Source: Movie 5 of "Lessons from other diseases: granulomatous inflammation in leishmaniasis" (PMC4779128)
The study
A review of granulomas in leishmaniasis, centred on the mouse liver after infection with the parasite Leishmania donovani. It is illustrated with the authors' intravital imaging of Kupffer cells, the resident macrophages of the liver sinusoids, and of other immune cells in living mice.

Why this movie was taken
It is one of three movies (4 to 6, matched by number to Fig. 1d-f) of the liver 6 days after injection of L. donovani amastigotes expressing tdTomato. The mouse is an (mT/mG × LysMcre) F1 reporter: Kupffer cells are green and the liver sinusoids red. The parasites also carry a red fluorophore, so red or yellow-orange signal inside green cells may be parasites. The blue signal is not explained. Single panel, an extended focus view of a time-lapse. The printed clock (apparently h:min:s) runs from 0 to about 25 min. No scale is given.

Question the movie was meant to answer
Six days after infection, how are Kupffer cells with and without parasites arranged in the sinusoids, and what do they do over time?

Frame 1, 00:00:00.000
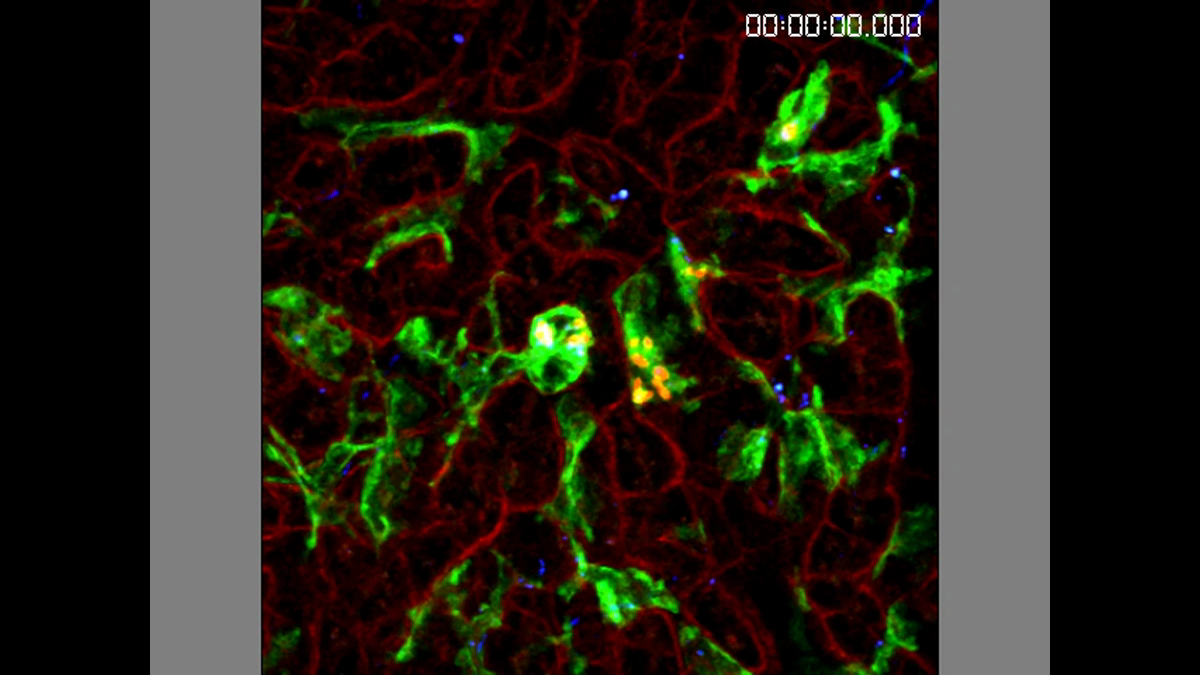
Kupffer cells, the resident macrophages of the liver, sit inside the sinusoids, where they filter slow-flowing blood and engulf microbes and debris. In this reporter mouse, Cre in LysM-expressing cells switches membrane tdTomato to membrane GFP, so Kupffer cells stand out against the tdTomato-outlined sinusoids, and the dark islands between are probably plates of hepatocytes. LysM-Cre also marks other myeloid cells, so not every GFP cell need be a Kupffer cell. L. donovani amastigotes are known to survive in the macrophage's phagolysosomes, and in mouse liver infected Kupffer cells become the cores of granulomas. The movie asks whether carrying parasites changes how these cells behave.

At day 6 the parasite load is very uneven. Most GFP cells hold no obvious tdTomato bodies and stretch or branch along the vessels, a shape that exposes much membrane to blood. A few are loaded: an elongated cell holds a cluster of discrete bodies, probably amastigotes or groups of them, and its rounded neighbour holds several more beside dark, vacuole-like spaces. Two other cells carry smaller deposits. The rounded cell touches branched GFP processes, perhaps early clustering, but no compact granuloma surrounds it. The small unexplained particles lie both on GFP cells and apart from them.

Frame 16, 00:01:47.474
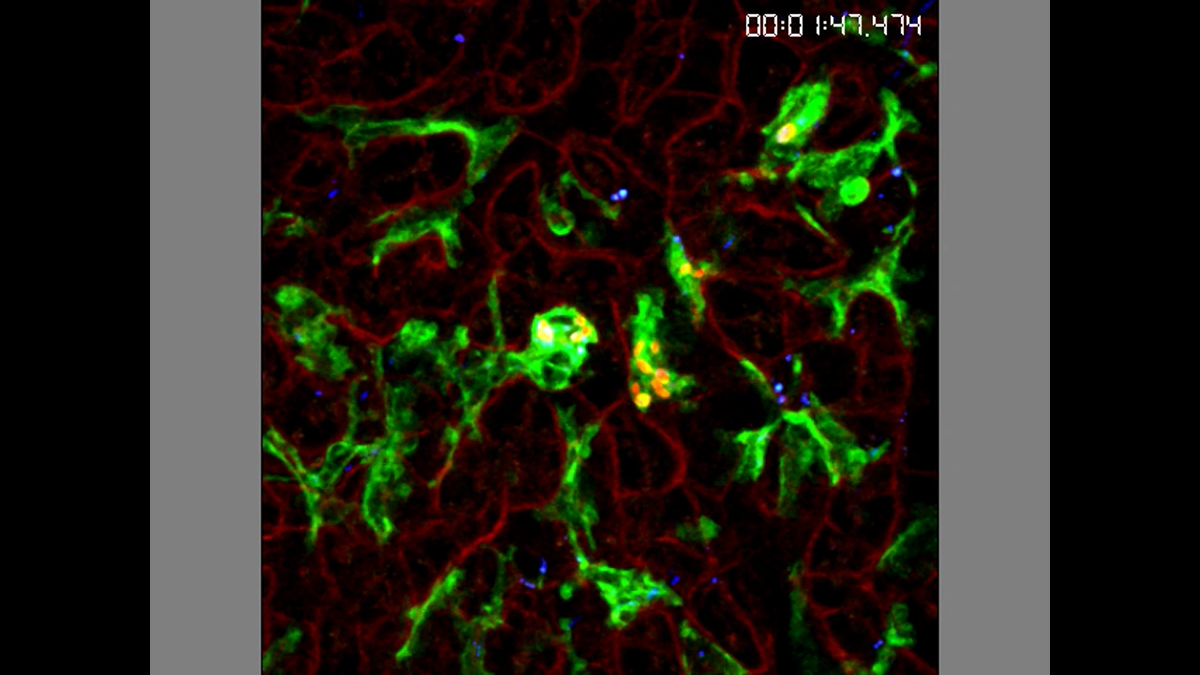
The Kupffer cells stay anchored in their sinusoids while reshaping their edges within tens of seconds, as expected of sessile macrophages sampling blood, probably through actin-driven ruffling. Among cells without obvious parasites, the branched one beside the cluster of small particles draws its broad sheets into narrower arms, and elsewhere a process forms a small ring, perhaps a ruffle or cup closing.

The loaded cells also remain in place but are not inert. The elongated one pulls in and narrows its parasite-free end, while its tdTomato bodies stay grouped at the other end with only small shifts. The rounded one keeps its shape and its contact with the branched processes, so a heavy load has not silenced the membrane.

A smooth, bright GFP sphere, much smaller than the rounded Kupffer cell, appears abruptly beside a branched cell at the end of the interval. It could be a LysM-lineage leukocyte (neutrophil or monocyte) carried in by blood, or a membrane bleb; whether it stays or moves should help decide.

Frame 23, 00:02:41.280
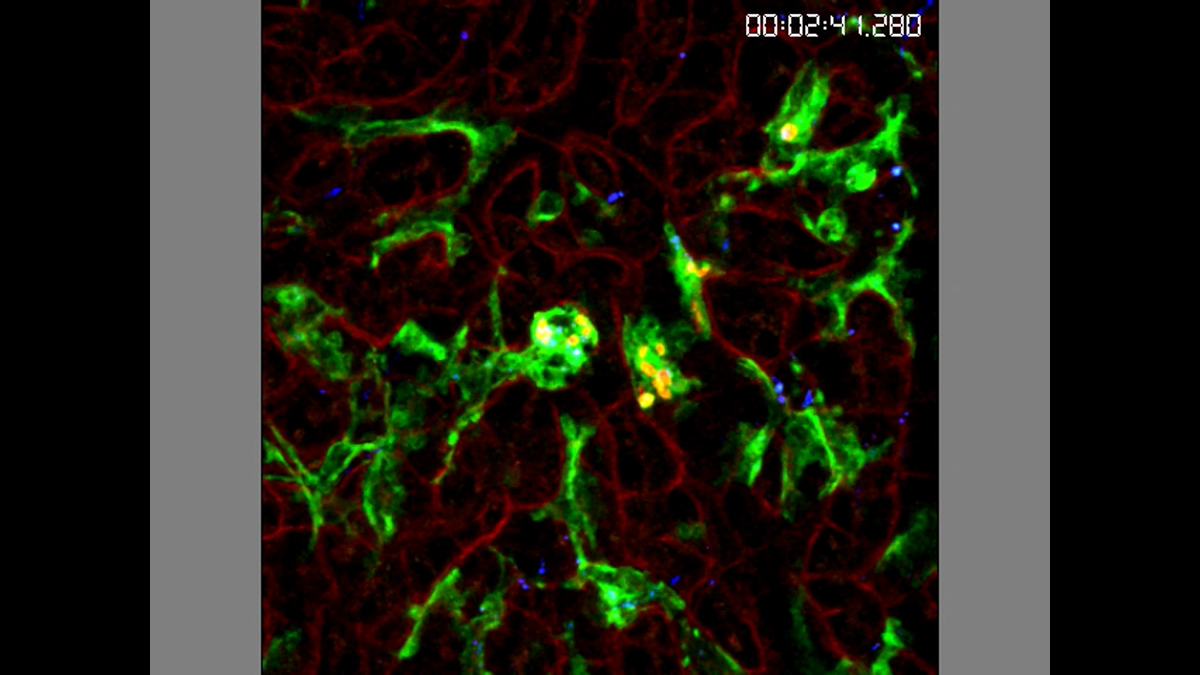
The most heavily loaded elongated Kupffer cell changes shape without leaving its sinusoid. Its parasite-free end, narrowed earlier, now shortens and spreads into a broad sheet, while its tdTomato bodies stay grouped with only small shifts. The cortex therefore seems to remodel largely independently of the parasite-filled vacuoles, probably through actomyosin contraction and new ruffling. The smaller loaded cell nearby extends a tapered end along the vessel. The rounded cell again barely changes.

The uninfected-looking branched cell rebroadens some arms into sheets, so its earlier narrowing was part of reversible surface activity. The small ring elsewhere persists, shifting slightly and thickening on one side. It is nearly as wide as the GFP sphere, so it could be a hollow-looking rounded cell as well as a ruffle, and no cargo is visible inside.

The GFP sphere stays beside its branched neighbour, which rules out free flow in blood, then loses its smooth outline. Both an arrested leukocyte and a retracting bleb remain possible. A second rounded GFP body is faint at 2:06 and bright and hollow by 2:41. The thin process beside it keeps its place, so this is more likely a leukocyte moving into the imaged depth than the process rounding up.

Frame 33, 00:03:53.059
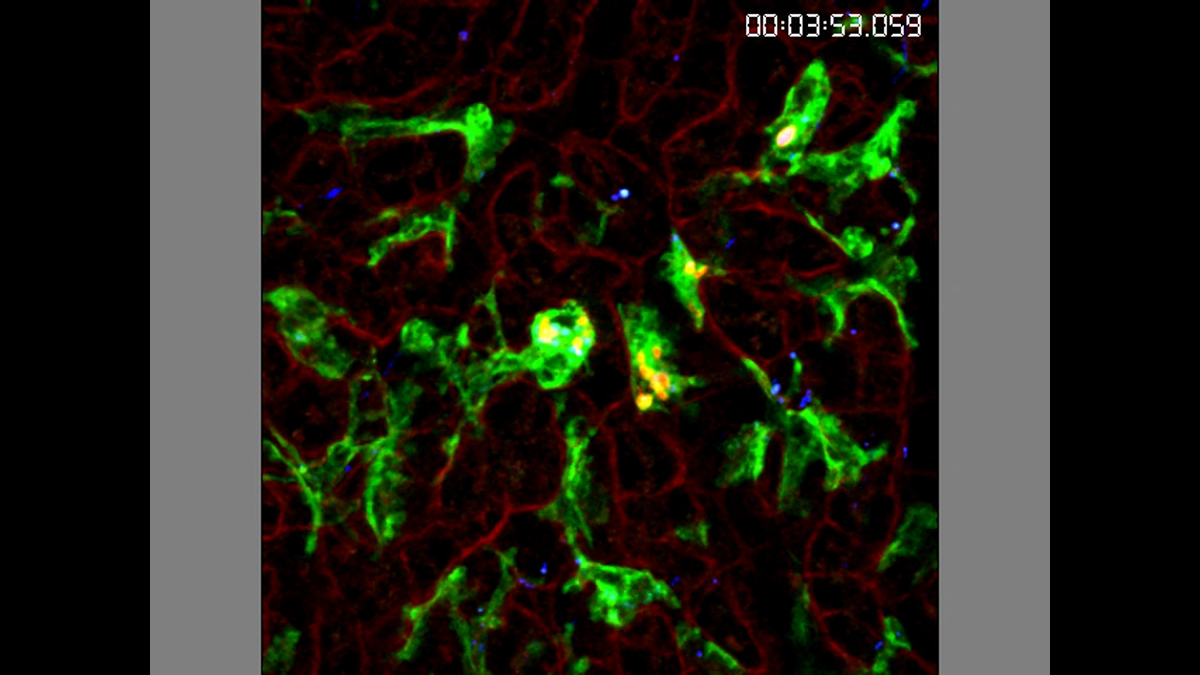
The hollow GFP body that appeared near the branched cells now travels. It advances by small, steady steps toward the lower branched cell and ends close to it. Blood flow would carry a free cell away far faster, so this looks like a LysM-lineage leukocyte crawling along the sinusoid wall. The thin strand beside it was there before the body arrived, so it is a resident process along which the body moves and not a tail. A swelling sliding along that process is still possible.

The earlier sphere edges along its branched neighbour's arm until the two signals nearly merge, as the neighbour spreads a sheet. Its identity stays open.

The Kupffer cells remain in place. The smaller loaded cell reverses its recent extension, shortening and widening around its tdTomato deposit. The heavily loaded elongated cell keeps its sheet and parasite cluster, and the rounded one hardly changes. Among cells without obvious parasites, one gains a rounded GFP body at its bend within one sampling step. That suddenness fits a leukocyte being caught there better than slow gathering of membrane, though a ruffle is not excluded. The small ring elsewhere shrinks to a patch and is gone by the end, without visible cargo.

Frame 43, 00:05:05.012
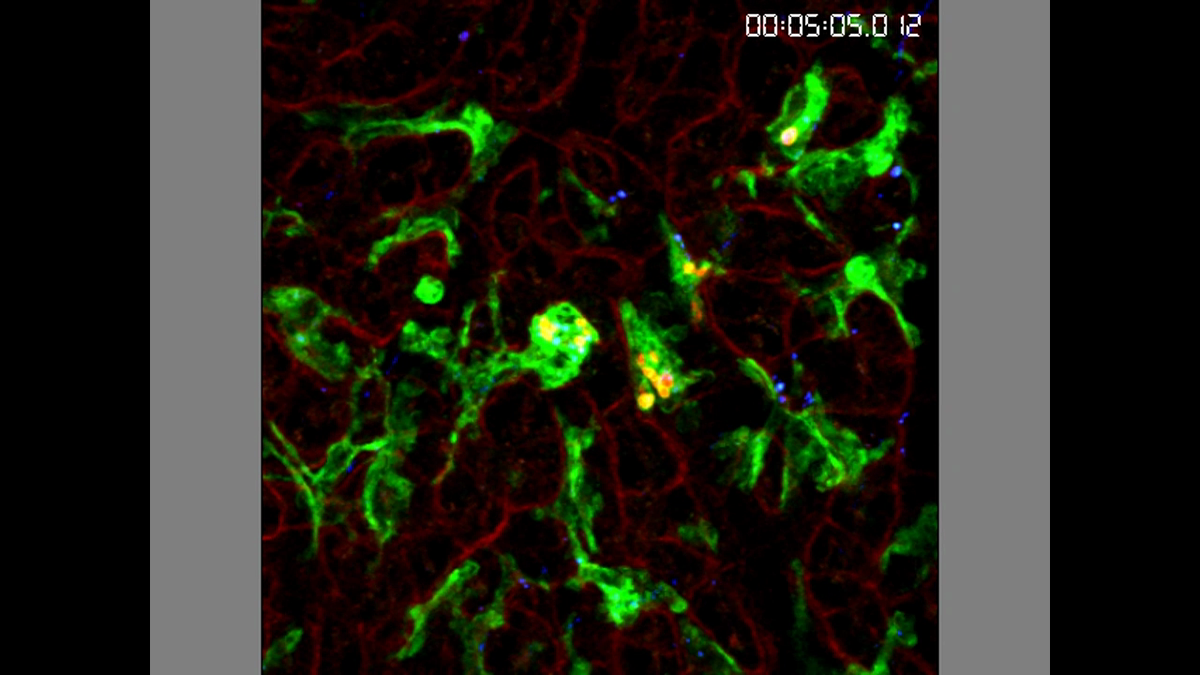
Rounded GFP cells now seem to be arriving in sinusoids held by stationary Kupffer cells. Within one sampling step of about 18 seconds, two smooth spheres appear: one seated on the lower branched cell, the other touching no visible GFP cell. A bleb should stay joined to its parent, so the isolated sphere is more likely a LysM-lineage neutrophil or monocyte delivered by blood and briefly caught. Neither sphere lies on a loaded cell, so there is no sign yet of homing to parasites.

The earlier hollow body disappears as a distinct shape at the lower branched cell early on, leaving only faint thin membrane there. It may have flattened, merged, left the imaged depth or been swept off. The sphere that later appears at almost the same place could be the same cell or a new arrival.

The elongated loaded cell draws its parasite-free sheet into a taper while its parasites stay grouped. The smaller loaded cell thins around its lower tdTomato deposit, and the one with a single large deposit opens a dark gap, perhaps between membrane folds. The rounded cell barely changes.

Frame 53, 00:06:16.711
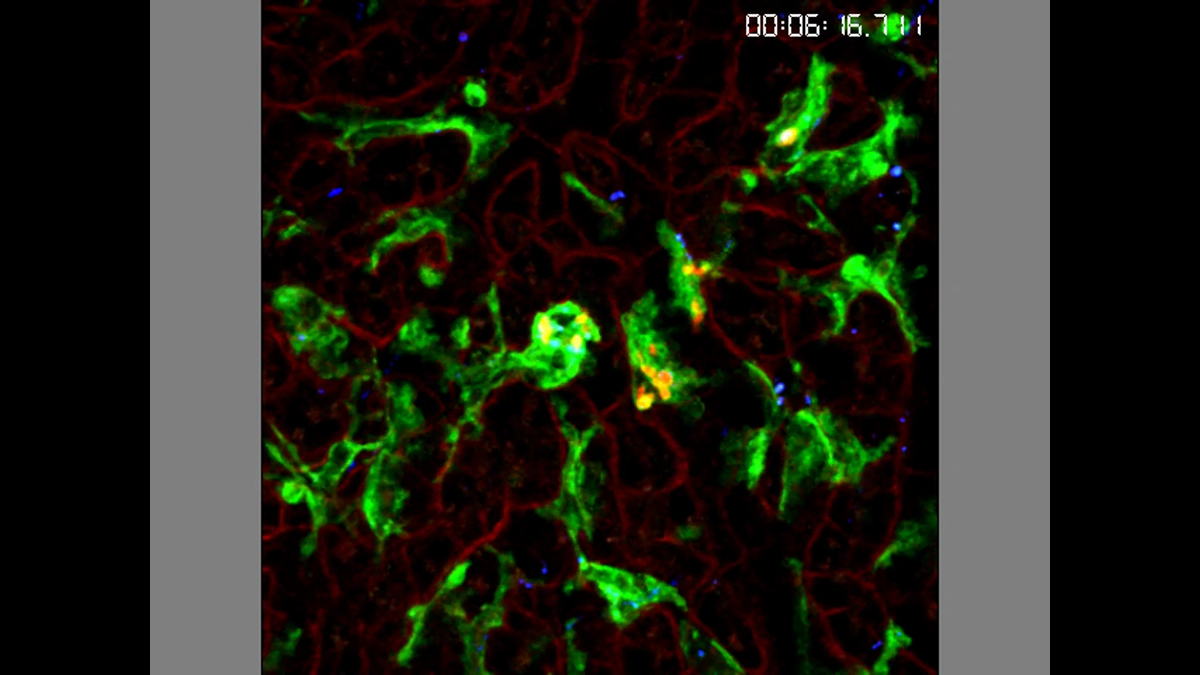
Small, rounded GFP cells are crawling through sinusoids where the Kupffer cells stay put. The rounded body at the Kupffer cell's bend separates from it and moves off within about a minute, so it was probably an adhering LysM-lineage neutrophil or monocyte. Another rounded cell enters beside the branched cell at the field's edge and advances along its process by roughly its own width per minute. The isolated sphere shrinks, loses its smooth outline and shifts until it meets an arched Kupffer cell's tip, as a crawling cell changing shape could; the one on the lower branched cell stays. These contacts involve cells without obvious parasites, so homing to infected cells is still not evident.

The loaded cells keep remodelling reversibly. The elongated one broadens its taper again, and the smaller one refills with GFP membrane around its lower tdTomato deposit. The single-deposit cell closes its gap, which fits membrane folds. The rounded one keeps its place and processes.

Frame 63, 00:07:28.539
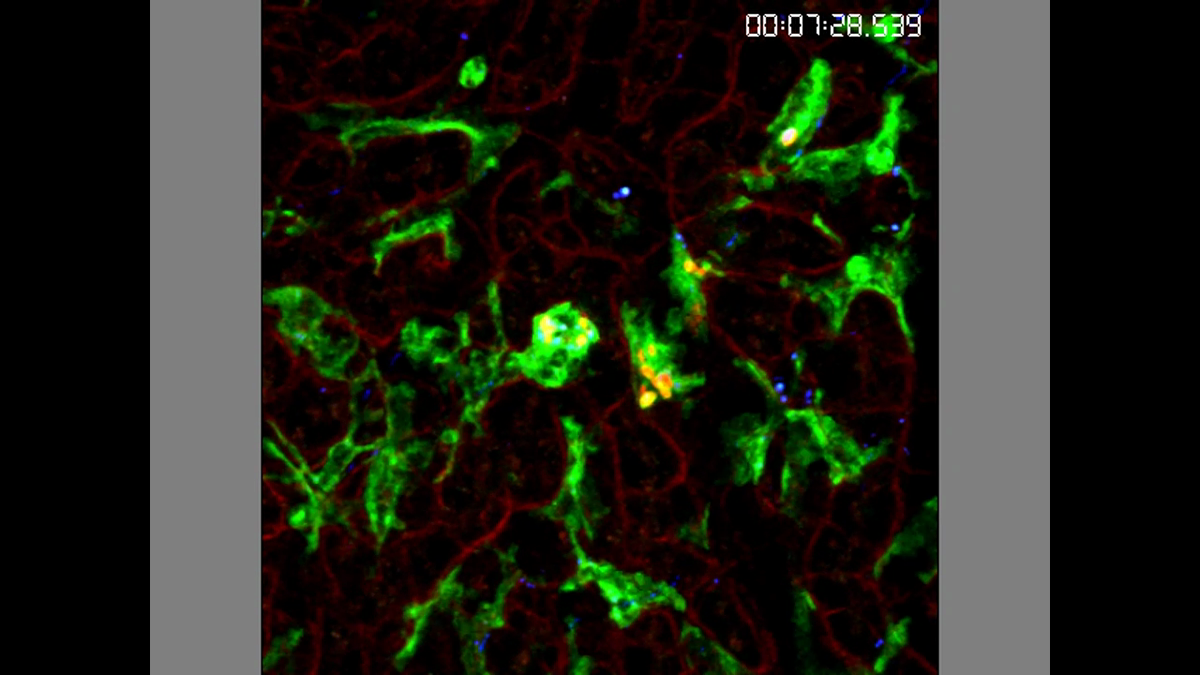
The loosely attached GFP cells keep turning over while the Kupffer cells hold their sinusoids. The cell that separated from a Kupffer cell's bend moves farther from it, as a crawling leukocyte would. The cell that entered at the field's edge also creeps on, by about its own width, then slows against the branched cell there. The sphere that had reached the arched Kupffer cell's tip fades to a trace in one sampling step and is gone by the next. It had been dimming since it was isolated, so it probably crawled out of the imaged depth, though detachment or flattening is possible. The spheres on the upper and lower branched cells of the opposite edge stay put, which fits firm adhesion. A bright bulge on a branched cell near the rounded, loaded one lasts a single time point, too brief to separate a passing leukocyte from a membrane bleb.

Nearby GFP processes form a curved flap and a small loop; the loop becomes a knob, perhaps a closing ruffle, with no visible cargo.

In the smaller loaded cell, the lower tdTomato deposit dims at the last time point while the upper one stays bright. It has flickered throughout, so movement in depth is likelier than parasite killing. The elongated cell's parasites remain grouped, and no cells visibly gather around the loaded cells.

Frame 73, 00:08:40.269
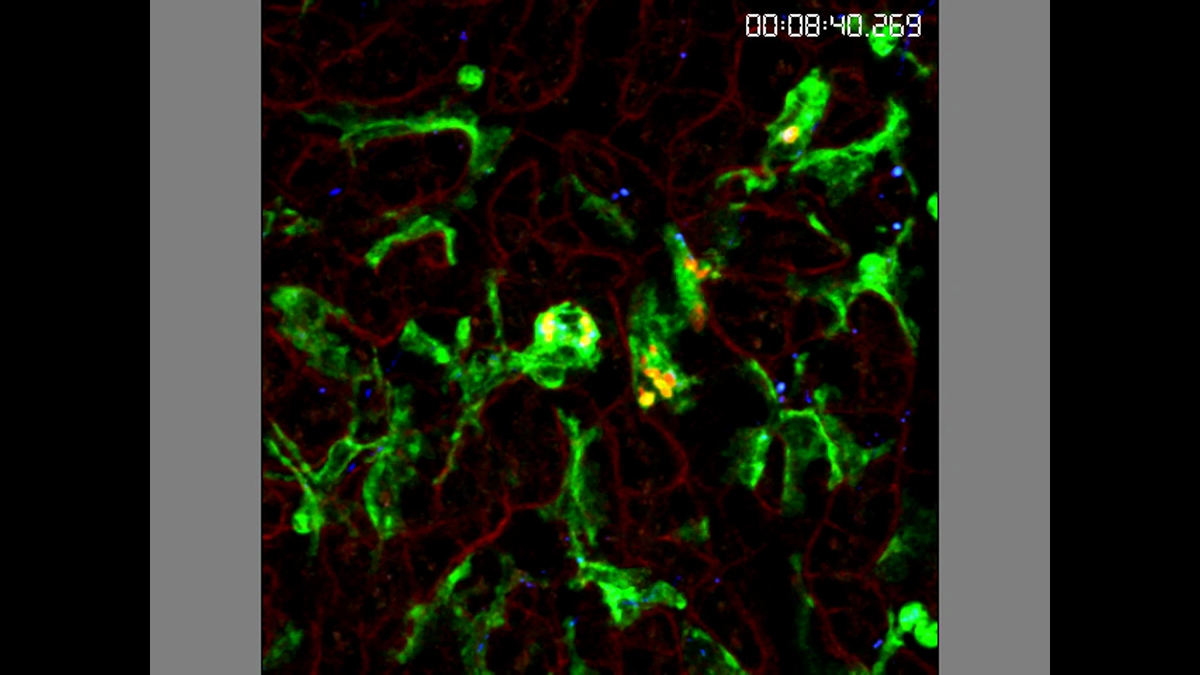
Visiting GFP cells arrive together in one sinusoid while another leaves. Beside the GFP process near the lower edge, several irregular bodies appear within one sampling step, and by the next they have rounded into adjoining spheres that hold for over half a minute. This fits LysM-lineage leukocytes arresting in a sinusoid, though none is touching a visibly loaded Kupffer cell. At the start of the interval, the sphere held by the upper branched cell since 1:47 disappears within one sampling step, a stay of nearly six minutes that its host outlasts unchanged, as an adherent cell letting go would. The cell that earlier left a Kupffer cell's bend has rounded up and almost stopped, as crawling leukocytes often pause. The sphere on the lower branched cell creeps along it, so it is probably an adherent cell rather than a fixed part.

In the smaller loaded cell, the lower tdTomato deposit brightens, dims and brightens again, supporting movement in depth rather than parasite death. The elongated cell pushes a brief loop up to that neighbour's margin, then spreads a parasite-free sheet while its parasites stay grouped. The rounded cell develops a ring-like margin around a dark pocket at its lower side, perhaps a membrane fold or vacuole. The branched cell beside the small particles narrows its sheets into arms again.

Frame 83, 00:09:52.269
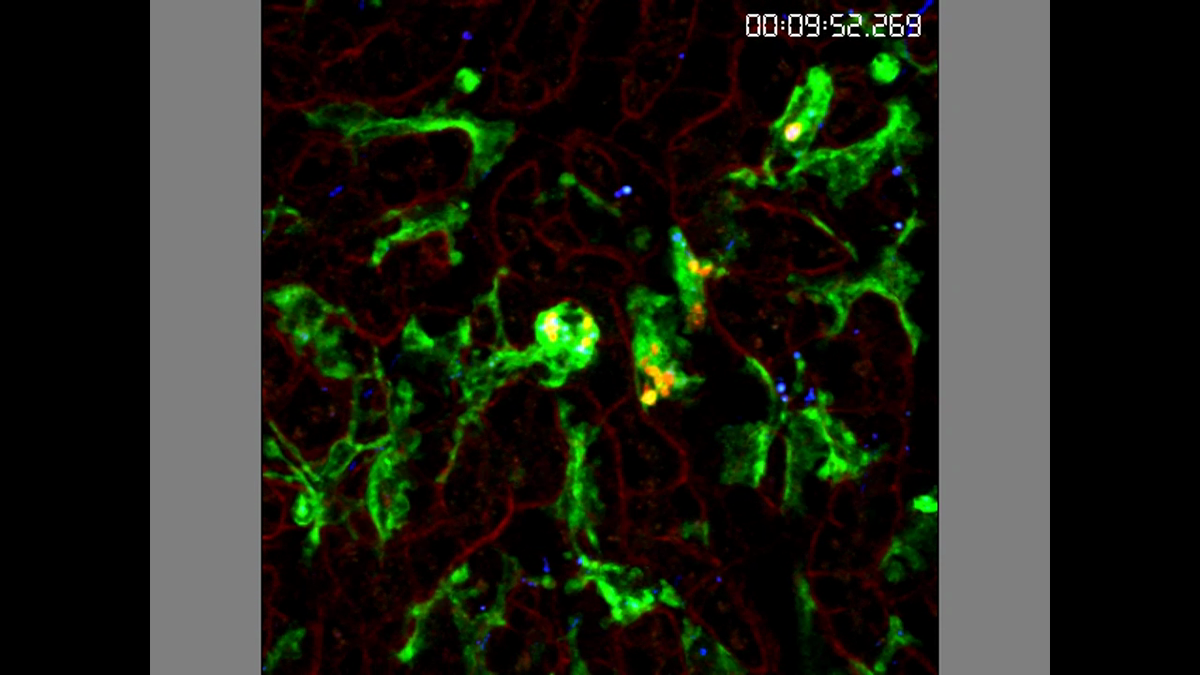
Some visiting GFP cells leave as abruptly as they came, while others linger and the Kupffer cells remain. The adjoining spheres near the lower edge are reduced by the middle of the interval and gone soon after, exposing the process beside them. So the group was probably LysM-lineage leukocytes arrested for a minute or so, rather than a forming granuloma. The sphere on the lower branched cell loses its smooth outline, then disappears within one sampling step; its host stays in place with a thin sheet there. This favours an adherent cell that detached, though flattening or a resorbed bulge would look similar. By contrast, the cell that crawled in at the opposite edge stays parked on its branched cell, and the one that left a Kupffer cell's bend hardly moves.

Another rounded cell advances by roughly its own diameter to lie near the single-deposit Kupffer cell, without visible contact, so homing remains unproven.

The elongated loaded cell pushes out a thin-rimmed sheet whose edge almost reaches the smaller loaded cell, then fills and shortens around a still-grouped parasite cluster. The rounded cell's ring-like pocket loses its form, which favours a transient membrane fold. The branched cell beside the small particles spreads its arms into sheets again.

